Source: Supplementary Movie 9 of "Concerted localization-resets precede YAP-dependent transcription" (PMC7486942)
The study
The authors tag the transcriptional regulator YAP at its own gene in cultured human breast epithelial cells (MCF10A) and follow where it sits in living cells under different signals. One is thapsigargin (TG, 1 µM), a drug that raises calcium inside the cell.

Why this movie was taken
It belongs to the experiments on the mechanics of the nucleus during TG treatment. Left panel, labelled MCF10A: control cells. Right panel, labelled +LamΔ50: MCF10A cells overexpressing the Δ50 lamin A variant, used because it is reported to make the nucleus more rigid. Both panels are greyscale and show nuclei. The signal is probably the live DNA stain SiR-DNA, but the caption does not say; the variant line also carries an mCherry label, so the right panel's channel is uncertain. The printed clock runs from 0 to 29 min over 30 frames, about 1 min apart. Cells were imaged immediately after TG was added; the exact moment of addition relative to 0 min is not stated. Scale bar 25 µm.

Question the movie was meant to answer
What, if anything, happens to the size and shape of nuclei over time with TG, and is it the same or different in the two panels?

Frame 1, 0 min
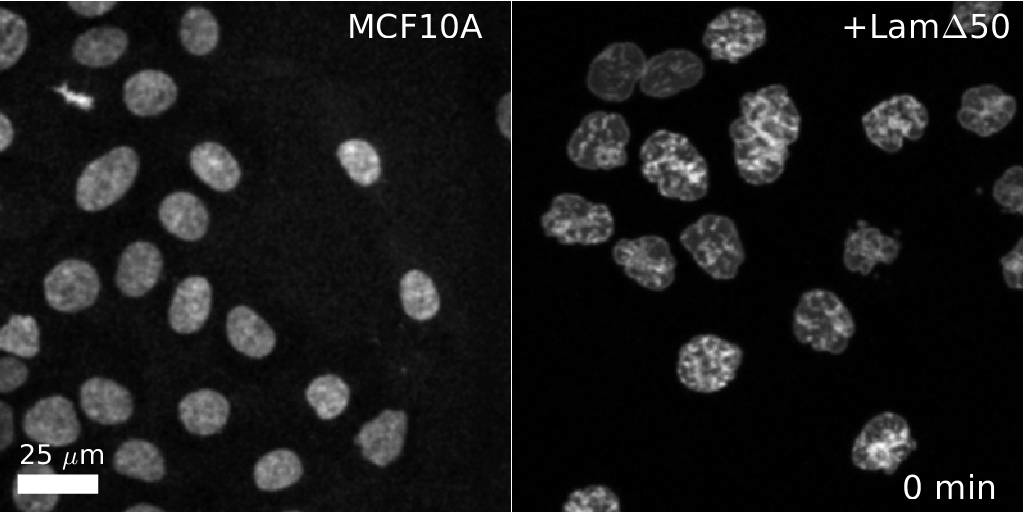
These nuclei owe their shape to a balance of forces. The lamina, a lamin meshwork under the inner membrane, and the chromatin resist deformation, while actomyosin pushes and pulls from outside and osmotic balance sets volume. Thapsigargin blocks the SERCA pumps that refill the endoplasmic reticulum, so calcium leaks out and store-operated entry adds more. Cytosolic calcium can quickly reorganise actin and myosin, and the movie asks whether that deforms the nucleus and whether a stiffer lamina resists it.

At 0 min the control nuclei are mostly smooth ovals about 15–20 µm long with finely mottled, fairly even chromatin, typical of interphase. One small, intensely bright, jagged body is probably condensed chromatin, either mitotic or dying.

The LamΔ50 nuclei are already misshapen: many are lobed and wrinkled, and one has small blebs or fragments beside it. In other work, Δ50 lamin A keeps its farnesyl anchor, builds up at the membrane and causes such lobulation. Their bright rims and fold-like network suggest lamina signal rather than DNA alone, and the dimmer, smoother pair may express less variant. These defects therefore are a baseline difference, probably present before the drug; stiffness itself is not visible here, and any drug response must be judged against each nucleus's own starting shape.

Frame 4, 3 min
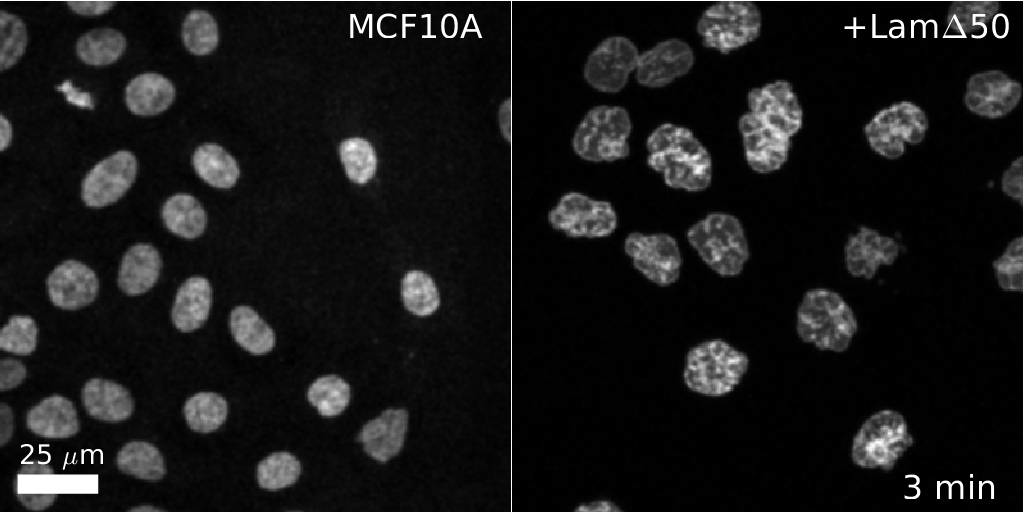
Nuclei in both panels contract together, and quickly: their outlines are unchanged for the first minute, then every measurable nucleus loses area by 3 min. Controls lose about 8–23% (median 13%), most in the round one near the lower centre. LamΔ50 nuclei lose about 3–18% (median 7%), most in the far-left lobed nucleus and the large stacked-lobe one, while keeping their own folds. So the first response has the same direction and onset in both, smaller on average with the variant, with overlap. The already fragmented nucleus barely changes.

Such a synchronous start suggests a drug signal reaching all cells. In other epithelial cells, thapsigargin with extracellular calcium moves actin from the cortex to the ER around the nucleus (PMC5140269); an actin shell of that kind could squeeze nuclei here, but actin isn't shown. Water loss is an alternative, and this flat view can't tell volume loss from a nucleus becoming taller.

LamΔ50 nuclei also move 1–3 µm in differing directions, on top of a shared shift of about 1 µm, consistent with cells pulling or crawling. The condensed control body stays a ragged bar that hasn't divided or fragmented, as a metaphase plate seen edge-on would.

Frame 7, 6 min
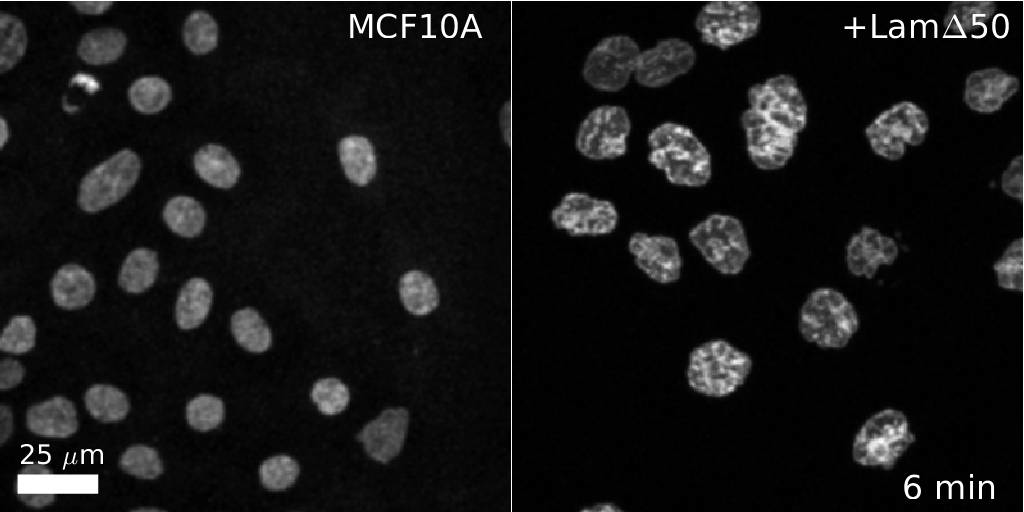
The shared contraction now splits into two fates: some nuclei keep shrinking while others re-expand. By 6 min half the measured control nuclei have lost a quarter or more of their outline area, up to about 38% in the round one near the lower centre, and they stay smooth. In contrast, the long oval had shortened from 24 to about 21 µm and is now back to 24 µm, and the two isolated ovals have also begun to regain area after a low at 3–4 min.

LamΔ50 nuclei do the same with smaller amplitude (median loss 11%, against 25% in controls). The left-hand group keeps shrinking and a nucleus near the field edge flattens on one side, while the stacked-lobe nucleus, lowest at 4 min, widens again. A stiffer lamina could limit the loss, but different calcium responses or cell forces could too. Reversal within minutes fits a transient squeeze better than lasting water loss; nuclei that continue may have lost volume or become taller.

In the control, the condensed plate appears as a ring at 4 min, as if tipped to face the viewer, then becomes two unequal masses about 9–10 µm apart. Tilted anaphase would explain this, though the asymmetry leaves apoptotic breakup possible.

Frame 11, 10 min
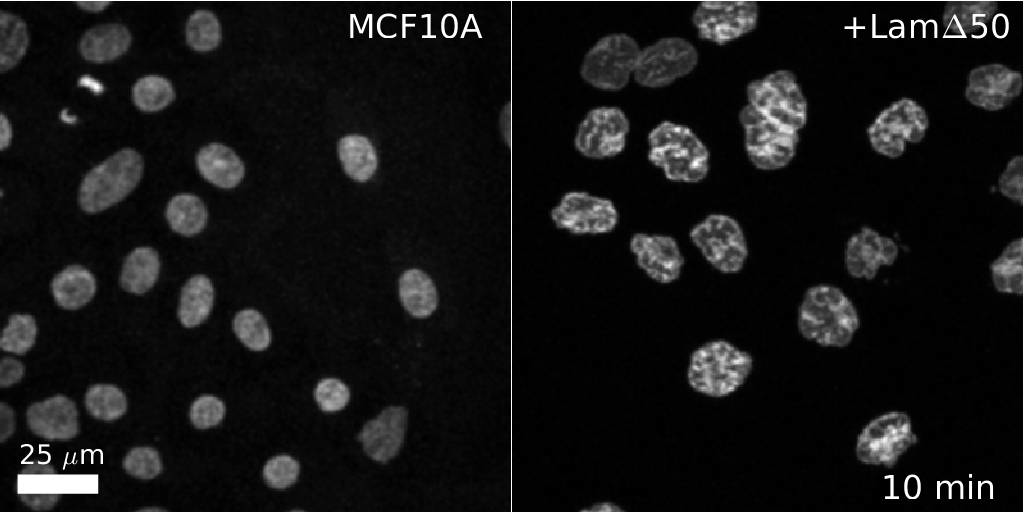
Control nuclei diverge further: the average hardly changes because continued shrinkage in some is offset by recovery in others. The round nucleus near the lower centre and its lower neighbours lose roughly another tenth of their 6 min area, down to 53–66% of their starting size, while staying smooth. The long oval and the isolated ovals are back to within about 5% of where they began. A single field-wide swelling or shrinking signal would not do this, so cells probably differ in calcium, contractility or ion loss.

LamΔ50 nuclei split in the same way. The left-hand group stays about 20–25% smaller, whereas the stacked-lobe nucleus has nearly regained its starting area and the nucleus near the field edge is refilling its flattened side. The nucleus nearest the lower edge narrows as its internal folds change, perhaps by tilting. Notches, lobes and nearby fragments persist throughout, so size can change without erasing an abnormal shape.

The dividing control cell is now clearer: its chromatin masses move from about 10 to 12–13 µm apart, and the larger becomes a compact bar perpendicular to the separation. This strongly favours anaphase over apoptotic breakup. The smaller mass is probably tilted or partly out of focus. Chromosome separation therefore proceeds during TG treatment in this cell.

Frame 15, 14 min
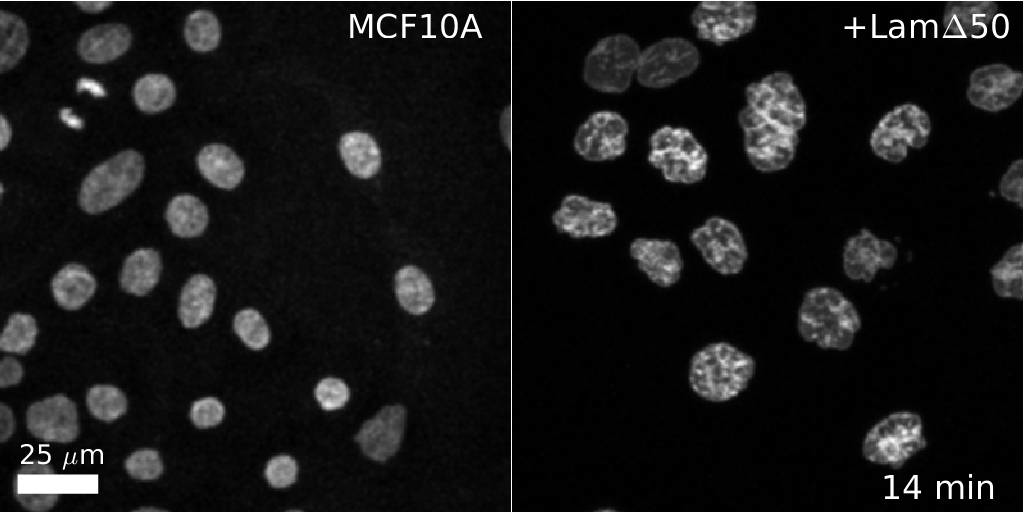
The strongly shrinking control nuclei are reaching their floor. The lower group loses only a few more percent of its starting area, ending at about half to two-thirds of it, most extreme in the round nucleus near the lower centre at 47%. The long and isolated ovals, which had re-expanded, now sit at or close to their starting size, and a few others regain slightly. The contraction is thus slowing to a stop in one set of cells and already reversed in another. Forces, water and the resistance of lamina and chromatin have probably come into balance at different points, though the movie shows neither calcium nor force.

The LamΔ50 left-hand group also drifts a little lower, to about a quarter below its start, while the stacked-lobe, round and fragmented nuclei are back near their starting areas with the same lobes. In the nucleus nearest the lower edge, the folds that looked different at 10–13 min return to their earlier layout, which points to a brief tilt or focus change rather than rebuilding.

In the dividing control cell, the smaller chromatin mass has become a second compact bar, roughly parallel to its sister, supporting anaphase and the earlier guess of tilt. The sets stay about 12 µm apart, so separation has finished or stalled, as in late anaphase or early telophase.

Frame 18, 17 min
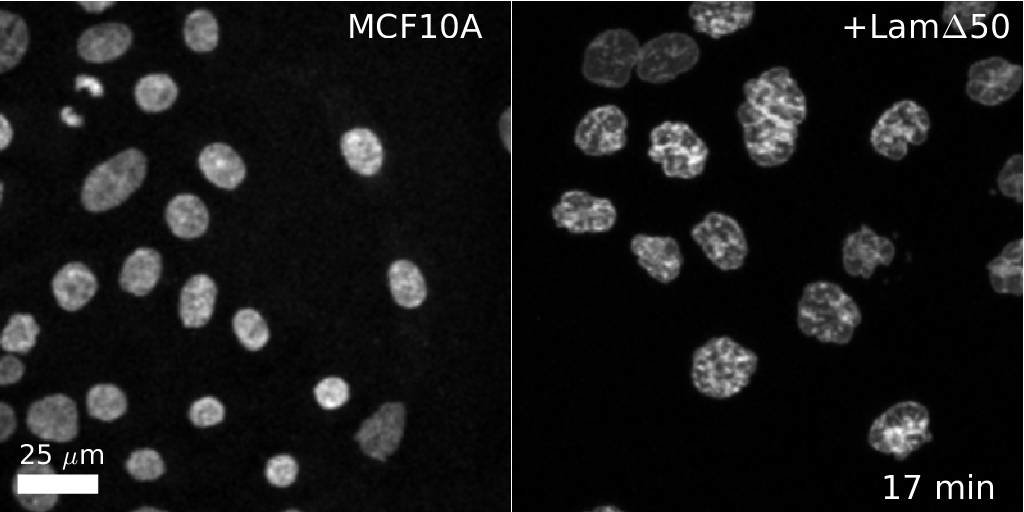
Interphase nuclei in both panels stay on the plateau, so the early control shrinkage neither resumes nor recovers. Control ovals keep their size and smooth contours. The isolated oval at the far side of the control field shifts about 2–3 µm without clear deformation, so its cell is probably crawling or its cytoskeleton is repositioning the nucleus.

LamΔ50 nuclei keep their lobes, notches and nearby fragments. The nucleus nearest the lower edge remains the most changeable: it moves relative to its neighbours while a small bulge persists on its lower side and its bright folds shift subtly. Slight rotation or local pulling could explain this; rupture is not evident. Persistent lobes fit a stable, abnormal lamina, but don't measure stiffness.

In the dividing control cell, the sister chromatin sets stay about 11 µm apart while the larger bends from a bar into a crescent and the smaller grows more compact. This fits late anaphase passing into telophase, though tilt could contribute; neither set has visibly decondensed, and envelope reassembly can't be seen.

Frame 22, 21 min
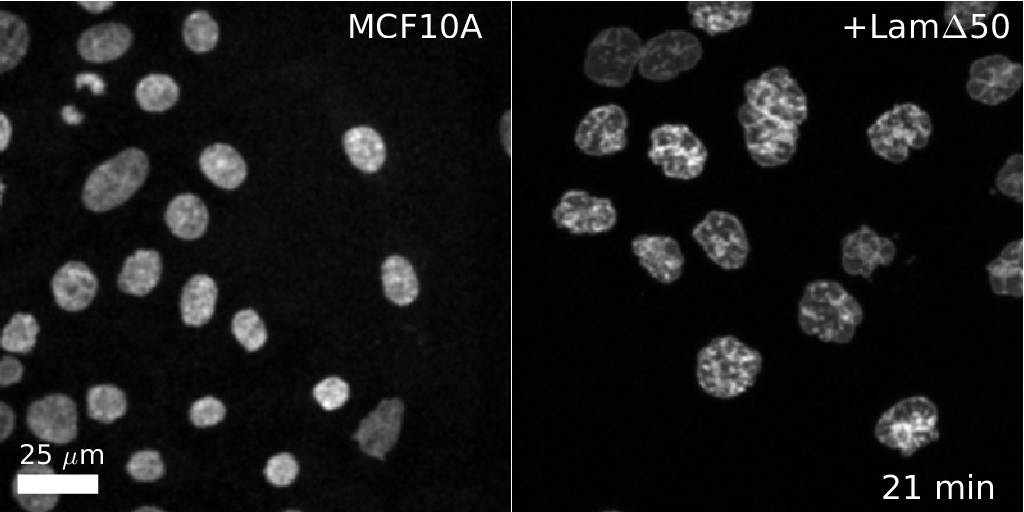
Most interphase nuclei in both panels stay on the plateau, so the strongly shrunken control nuclei have neither recovered nor deepened their contraction. An exception is the round, coarsely mottled control nucleus at the left, which is slowly regaining area, from about 65% of its start at 14 min to 74% now. A few controls, including this one's neighbour at the field edge, begin to show slightly bumpy or cornered outlines, perhaps envelope that no longer fits its contents. In the control, the large dim nucleus at the lower edge of the sparse region becomes more angular, with a tapered flank. The nearby isolated oval travels about 2.5 µm and turns slightly without collapsing. Cytoskeletal pulling or crawling probably explains both.

LamΔ50 nuclei also move: the round one and its lower neighbour shift roughly 2 µm, keeping their coarse folds and bulges. The notched nucleus broadens slightly as its indentation reorients, perhaps by rotation. Abnormal nuclei therefore still move and subtly reshape, so steady size doesn't by itself demonstrate rigidity.

In the dividing control cell, the sister chromatin sets remain about 12 µm apart, but both have begun to dim, and the larger spreads by about a tenth in area while interphase neighbours do not dim. That fits the first decondensation of telophase.

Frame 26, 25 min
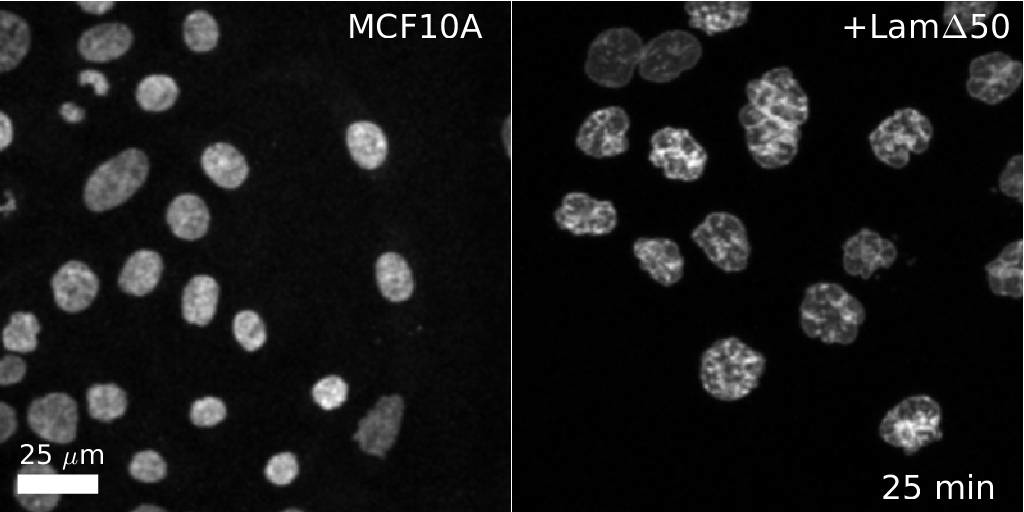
Interphase nuclei mostly stay on the plateau while their cells keep shifting them about. Control nuclei show no coordinated recovery or second contraction, though the round, coarsely mottled one at the left keeps slowly re-expanding, to about 78% of its start, with a slightly cornered outline. The two isolated control ovals drift steadily by about 1.5–2 µm yet keep their length, width and smooth contour, so crawling or cytoskeletal repositioning probably carries them without much net deformation.

LamΔ50 nuclei also diverge slowly: one in the left-hand group regains a few percent while its bright neighbour beside the stacked-lobe nucleus shrinks further, to about two-thirds of its start. The notched one moves about 1.5 µm, keeping its indentation. The small, dim nucleus with neighbouring fragments softens its projections slightly, while its lobes and fragments remain; a tilt or focus change could explain that.

In the dividing control cell, the sister sets stay about 12 µm apart while both swell and dim: the larger, now a hook, grows from about 42 to 50 µm². Telophase decondensation is therefore progressing under TG. At the control field's edge, beyond the long oval, a small, irregular condensed body glimpsed since about 12 min comes further into view; it could be mitotic or apoptotic.

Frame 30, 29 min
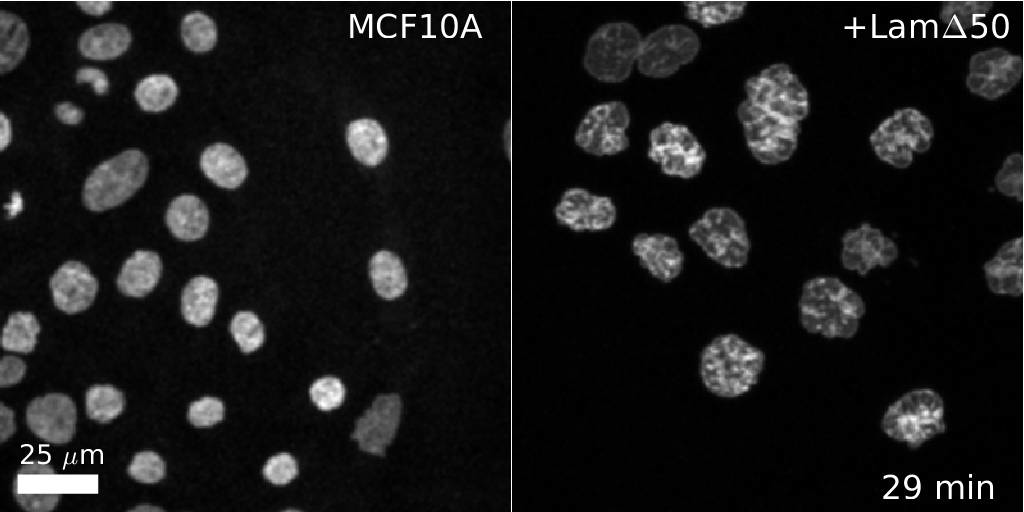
Interphase nuclei end the movie sorted into those that stayed contracted and those that recovered. Among the measured control nuclei, seven of 18 end at about half to two-thirds of their starting area, five are 13–23% smaller, and six are within a tenth, mostly after dipping early and re-expanding. Among 12 measured LamΔ50 nuclei, four neighbours in the left-hand group end 21–34% smaller and one about 11%, while seven are within 5% of their start; all keep their abnormal lobes. That fits greater resistance to deformation, but weaker forces or a different calcium response could produce it too. One isolated control oval drifts another 2 µm or so without deforming. Many LamΔ50 nuclei shift about 1–1.5 µm in a similar direction, so field drift may add to cell movement. The dim, fragmented nucleus has clear pointed projections again, so its softening at 25 min was not a lasting remodelling.

In the dividing control cell, the sister chromatin sets lie about 13 µm apart and are larger and dimmer than at 21 min, continuing telophase decondensation. The condensed body at the field edge moves inward and becomes brighter and more compact over the last two minutes. It had been brighter at 23 min and dimmer at 25–27 min, so moving through focus may contribute; mitotic condensation and apoptotic collapse both remain possible.

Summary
The nucleus's outline reflects a balance: lamina and chromatin resist, cytoskeletal forces push and pull, and water follows osmotic pressure. Thapsigargin blocks SERCA, so cytosolic calcium rises; this can trigger both actin rearrangement and ion loss.

Nothing changes for the first minute. Then every measured nucleus in both panels contracts by 5–7 min, and two fates follow. Some re-expand within about ten minutes: the long and isolated control ovals, and the stacked-lobe and round LamΔ50 nuclei. Others keep shrinking until roughly 14–17 min and stay small: the lower control group ends at about half to two-thirds of its starting area, and a left-hand LamΔ50 group at two-thirds to four-fifths. One control nucleus recovers only slowly and partly.

LamΔ50 nuclei start larger and lobed and stay lobed. Meanwhile a control cell separates its chromosomes between 5 and 10 min and begins telophase decondensation by about 21 min. Calcium, force and volume are not shown.

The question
Partly answered. With TG, nuclei in both panels become smaller, starting at the same time. Median area falls to about 75% in 18 control nuclei and 89% in 12 LamΔ50 nuclei at 6 min, and ends at 79% and 98%. Shape changes less: control nuclei remain oval or round, several of the most shrunken becoming rounder, and LamΔ50 lobes persist. The panels therefore differ in degree, with wide overlap. That fits a more resistant nucleus but doesn't prove it. There is one field per condition, no untreated control and no height measurement; starting size and shape, and possibly the label, also differ. Nuclei in the paper's Movie 11, before serum was added, hold their area within about 4% for up to 45 min, so such shrinkage isn't routine, but those cells are not a matched control.

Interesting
First, the early dip is shared and, in some nuclei, reversible. In other cells, thapsigargin with extracellular calcium moves actin from the cortex to the ER around the nucleus, and such calcium-driven resets reverse within minutes (PMC5140269). A brief squeeze of this kind, followed by lasting volume loss only in some cells, is my guess. I am confident of the dip, not of its cause. Test: image actin, calcium and 3D nuclear volume together, with INF2 knockdown or chloride-channel inhibitors.

Second, strong shrinkers lie together in both panels, but crowding doesn't explain this. The two most isolated control ovals recover, yet several nuclei with few close neighbours at the edge of the sparse region are among those that shrink most. Coupling between neighbours or local differences in spreading could produce such patches. Confidence is low, with one field each. Test: map calcium and shrinkage cell by cell with gap junctions blocked.

Third, two or three control nuclei develop slightly bumpy or cornered edges by 21–29 min, while most stay smooth. At least one is re-expanding as it does so, so simple excess envelope after shrinkage is not the whole story. Confidence is low because the bumps are near the resolution limit. Test: image lamin B1 and labelled histone in 3D, then restore volume with hypotonic medium.

